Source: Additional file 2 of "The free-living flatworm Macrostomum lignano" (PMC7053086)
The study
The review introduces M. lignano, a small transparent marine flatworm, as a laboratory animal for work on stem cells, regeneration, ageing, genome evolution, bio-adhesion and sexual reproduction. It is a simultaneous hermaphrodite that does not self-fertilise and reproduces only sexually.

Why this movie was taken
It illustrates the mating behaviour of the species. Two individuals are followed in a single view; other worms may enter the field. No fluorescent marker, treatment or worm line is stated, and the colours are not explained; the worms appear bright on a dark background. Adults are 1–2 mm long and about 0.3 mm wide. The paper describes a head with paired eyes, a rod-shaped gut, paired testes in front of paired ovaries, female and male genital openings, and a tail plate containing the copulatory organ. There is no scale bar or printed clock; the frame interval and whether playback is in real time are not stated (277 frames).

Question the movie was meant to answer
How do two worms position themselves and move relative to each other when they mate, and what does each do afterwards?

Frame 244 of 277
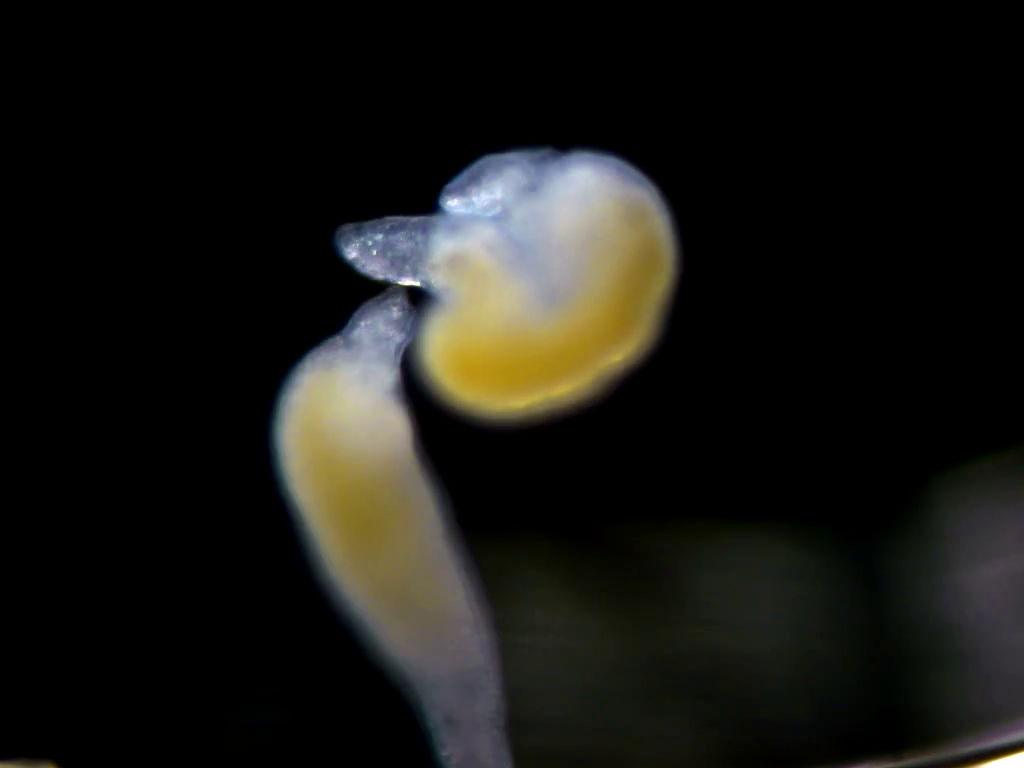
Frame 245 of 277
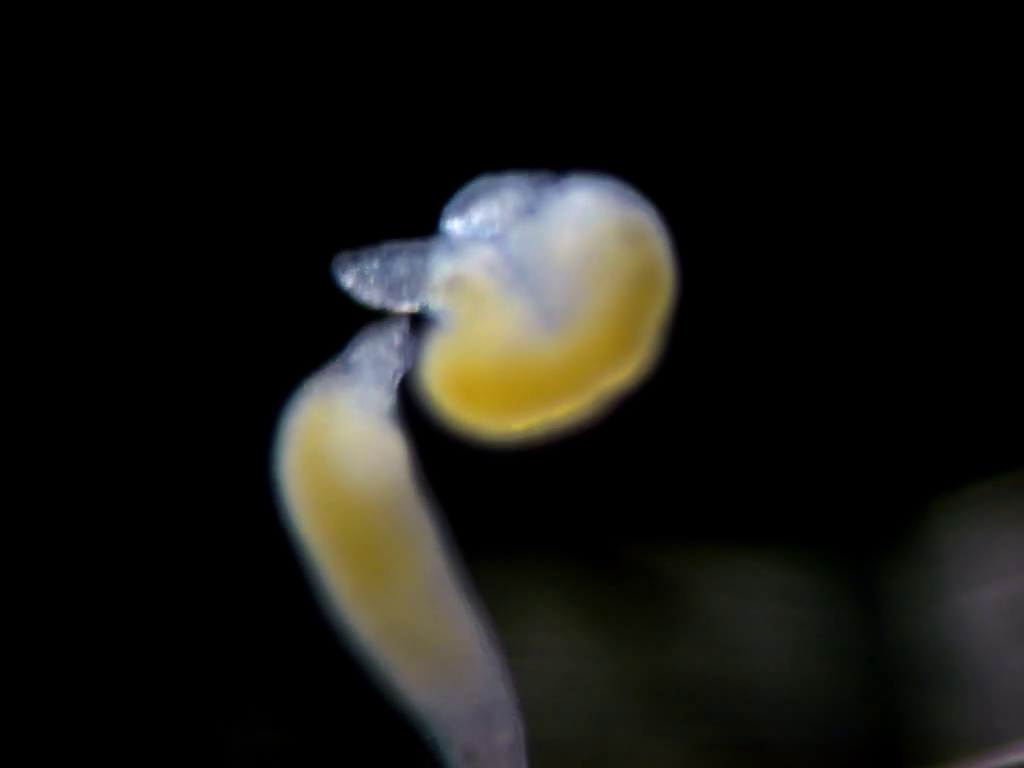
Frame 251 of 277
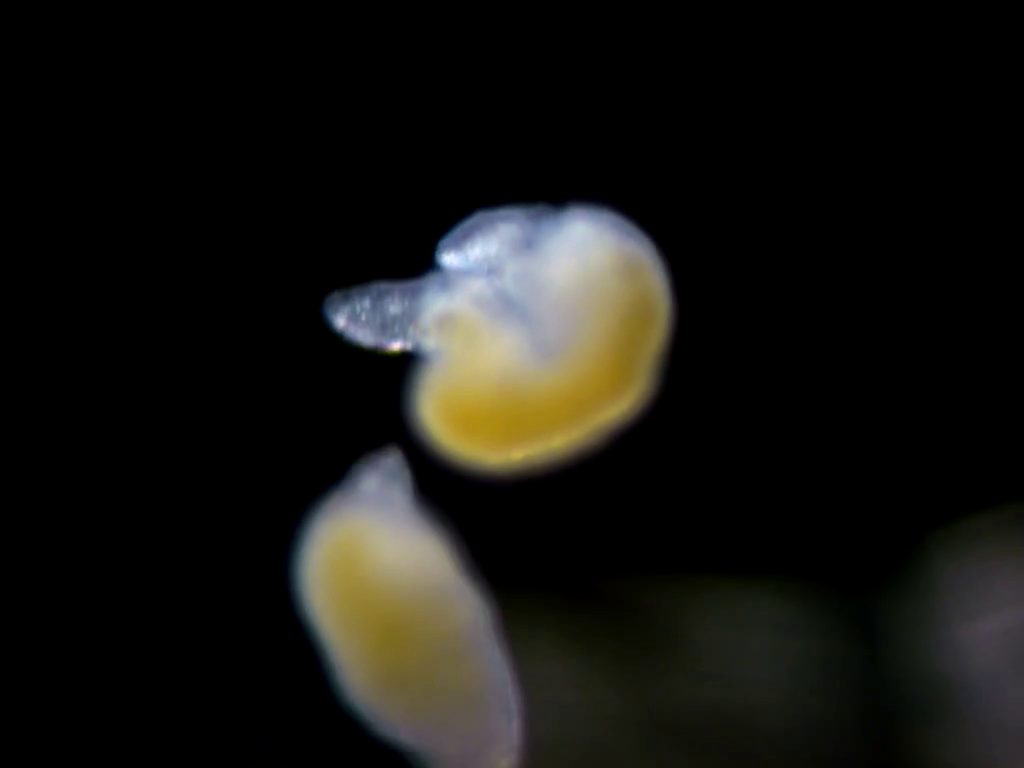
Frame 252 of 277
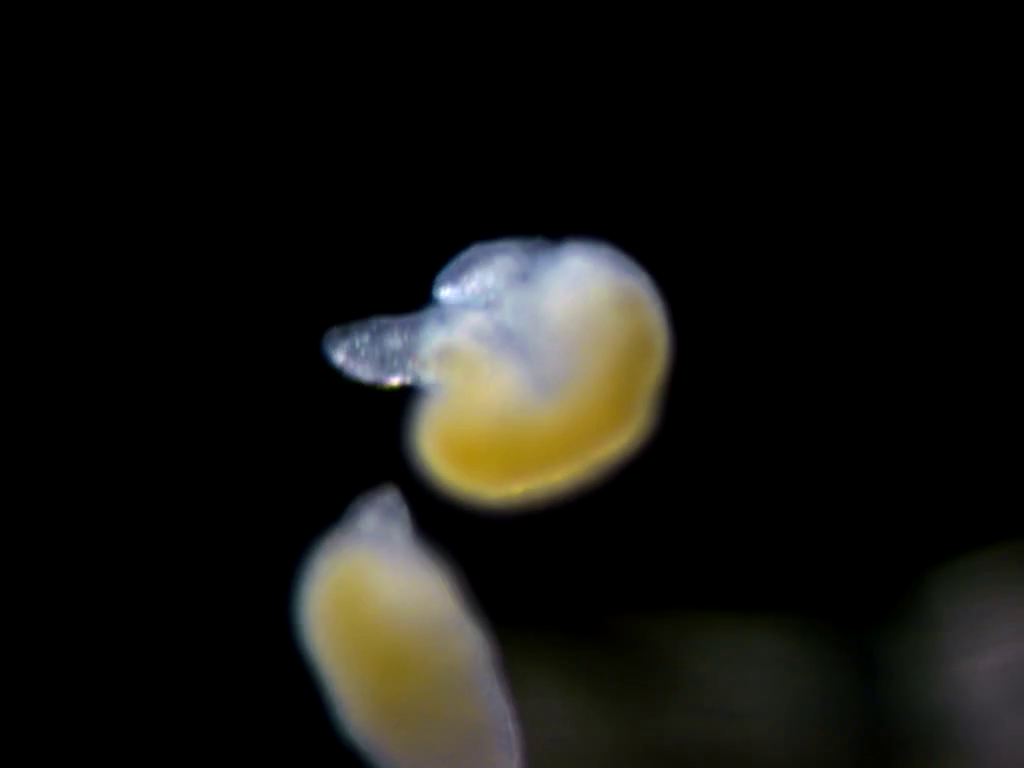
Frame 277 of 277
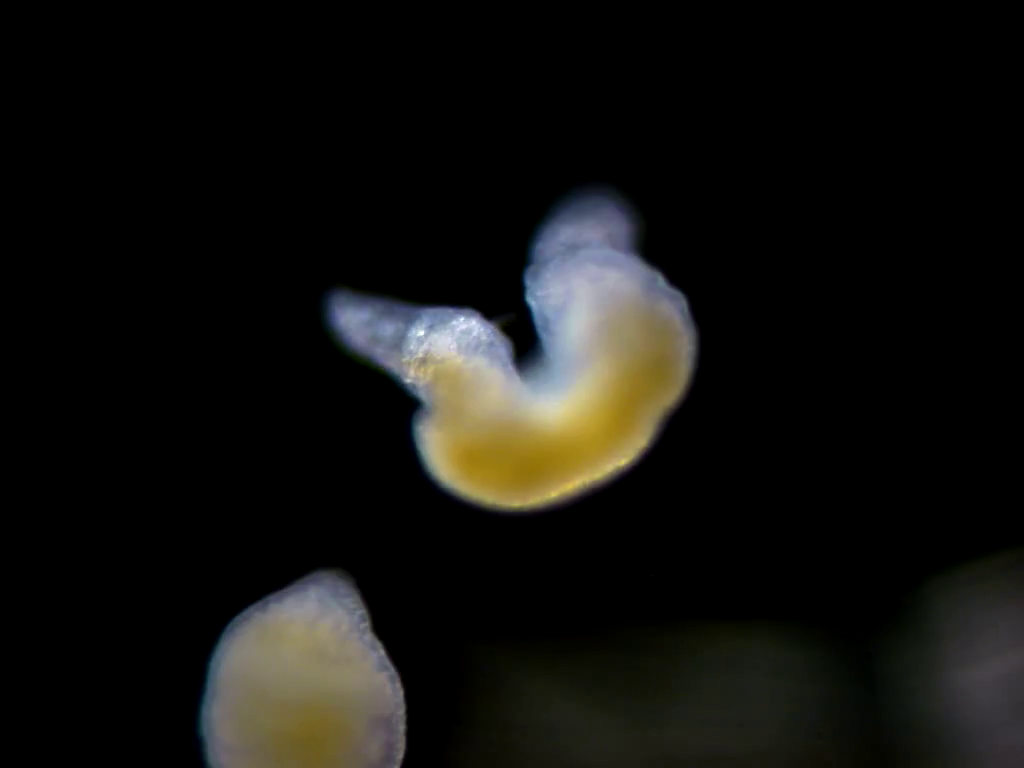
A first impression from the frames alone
A fine strand links the expected female opening to the mouth region as the fold opens, then hangs from the belly. Seen in frames: a thin, faint projection stands out from the belly wall of the cleft in the last frame. The step-by-step notes follow it spanning the cleft shortly before and detaching on the head side. Established knowledge: sperm often protrude from the female opening after a suck. Inference: the strand may be received sperm or ejaculate pulled outward by the pharynx. That would be a direct view of material being drawn at the moment the mouth lifts, not only sperm found afterwards. It could also be mucus, adhesive secretion or debris, and the resolution does not decide between them.

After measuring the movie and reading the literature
Sperm sticks out after the post-mating suck
As one mated flatworm unfolds after sucking at its own belly, a short pale wisp sticks out of the belly; the movie's authors already say it is sperm protruding from the female opening, and the frames do not show whether the mouth pulls it.

What could not be shown comes first. No donor-sperm marker exists here, neither the mouth nor the female opening is resolved, the stretch test was inconclusive, and there is one suck in one movie.

After a reciprocal mating, Macrostomum lignano often doubles over and puts its pharynx on its own female opening: the 'suck'. In this clip one worm does so while its partner leaves. The first reader saw a thin strand in the opening fold and suggested sperm or ejaculate caught while being drawn out.

The strand is real. It is present in 4 of 4 frames from 274 to 277, not from 269. In the last frame a tapering wisp about 21-28 px long stands out from the belly wall in front of the tail plate, against water of value zero. In 3 of 3 frames before that, a faint band crosses the gap. At similar width, most of the deeper cleft is far darker (at 276, 0-1 against about 26), so the band is not merely glow between walls.

The step from 'touches' to 'is pulled' is not supported. The gap at 276 (20-28 px) and the free strand at 277 are equal within error: no stretch or recoil can be measured, but contact cannot be excluded. I first judged the strand longer than the gap; that did not survive remeasuring. The far contact lies about 55-70 px behind dots that may be eyes, whereas the drawing puts the mouth close behind the eyes. The head is tilted and blurred, so this is weak evidence.

What is it? The source paper answers: its caption for this movie says that after the suck 'some sperm can be seen sticking out of the vagina of the worm (final frames)'. The site fits roughly, at 30% of body length from the tail against 20% in the drawing, which is not close. The length, on a rough scale, fits sperm. Fig. 4e shows received sperm in the antrum. Secretion remains a minor rival.

The phenomenon is well known. Protruding sperm after the suck is described as frequent. Ejaculate moving toward the pharynx during a suck has been filmed in M. hamatum, which shows far more than this clip can.

Neither other movie opened can test repetition: the 18-pair time-lapse shows worms only about 20-40 px long, and the tail film contains no mating.

Conclusion: a correct sighting of something the authors themselves point out. The unreported residue is a brief contact or overlap with the head side, whose cause is untested. Close-up filming with fluorescent-sperm donors would settle whether the mouth holds the strand.

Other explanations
1. Sperm still held and drawn by the pharynx, then released (a version of the sperm explanation): about 15%. For: a real band spans the gap in 3 of 3 frames, its length equals the gap at 276, and ejaculate moves toward the pharynx during sucks in M. hamatum. Against: no measurable stretch or recoil, and the contact seems to lie behind the mouth; both are weak tests.
2. Mucus, adhesive thread or prostate secretion: about 10%. For: would look similar at this resolution. Against: the authors' identification and the timing.
3. Debris: about 2%. Against: same place on the belly wall in 4 of 4 frames.
4. Wall glow, defocus or compression: can explain 269-273 and some bluish light in 274-276 (middle of the band 23/35/46 at 276, neutral 11/12/12 at 277). Rejected for the strand itself by the same-cleft control and the free end at 277.

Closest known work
PMC7053086 (opened): same clip, same strand, identified as sperm; does not mention the bridge. Left as new: only a brief unexplained contact in 3 frames.
PMC11948766 (passages opened), nearest other paper: in M. hamatum, received ejaculate is filmed moving toward the pharynx and being removed, with sperm sticking out after the suck; cites earlier M. lignano work for protruding sperm and says direct observation of removal had not been reported. Same behaviour and outcome; different species, better resolution.
PMC7393371 (passages opened): sperm is often seen sticking out of the antrum after a suck; no frame-level view of release.
PMC6953679 (passages opened): describes the suck as an apparent attempt to suck out the contents; no strand.
PMC4107727 (searched, only references returned).
Schaerer et al. 2004 ('these worms suck'): original description, cited in the above, not opened.

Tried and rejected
Looked for the strand from frame 245 on: not separable before 274. Same worm before the suck: none visible, site partly covered. Partner, which leaves without sucking: a grey wedge beside its tail-plate base at 214-224 looks like a defocused body edge or fold, so it is no clean control. Automatic segmentation merged strand and wall; length taken from line profiles. My first claim that the free strand exceeded the bridged gap (18 px) was withdrawn after remeasuring (20-28 px). The along-axis gap could not be measured in 274, and hardly in 275. Local contrast did not locate mouth or female opening securely. Movie 8 was too coarse.

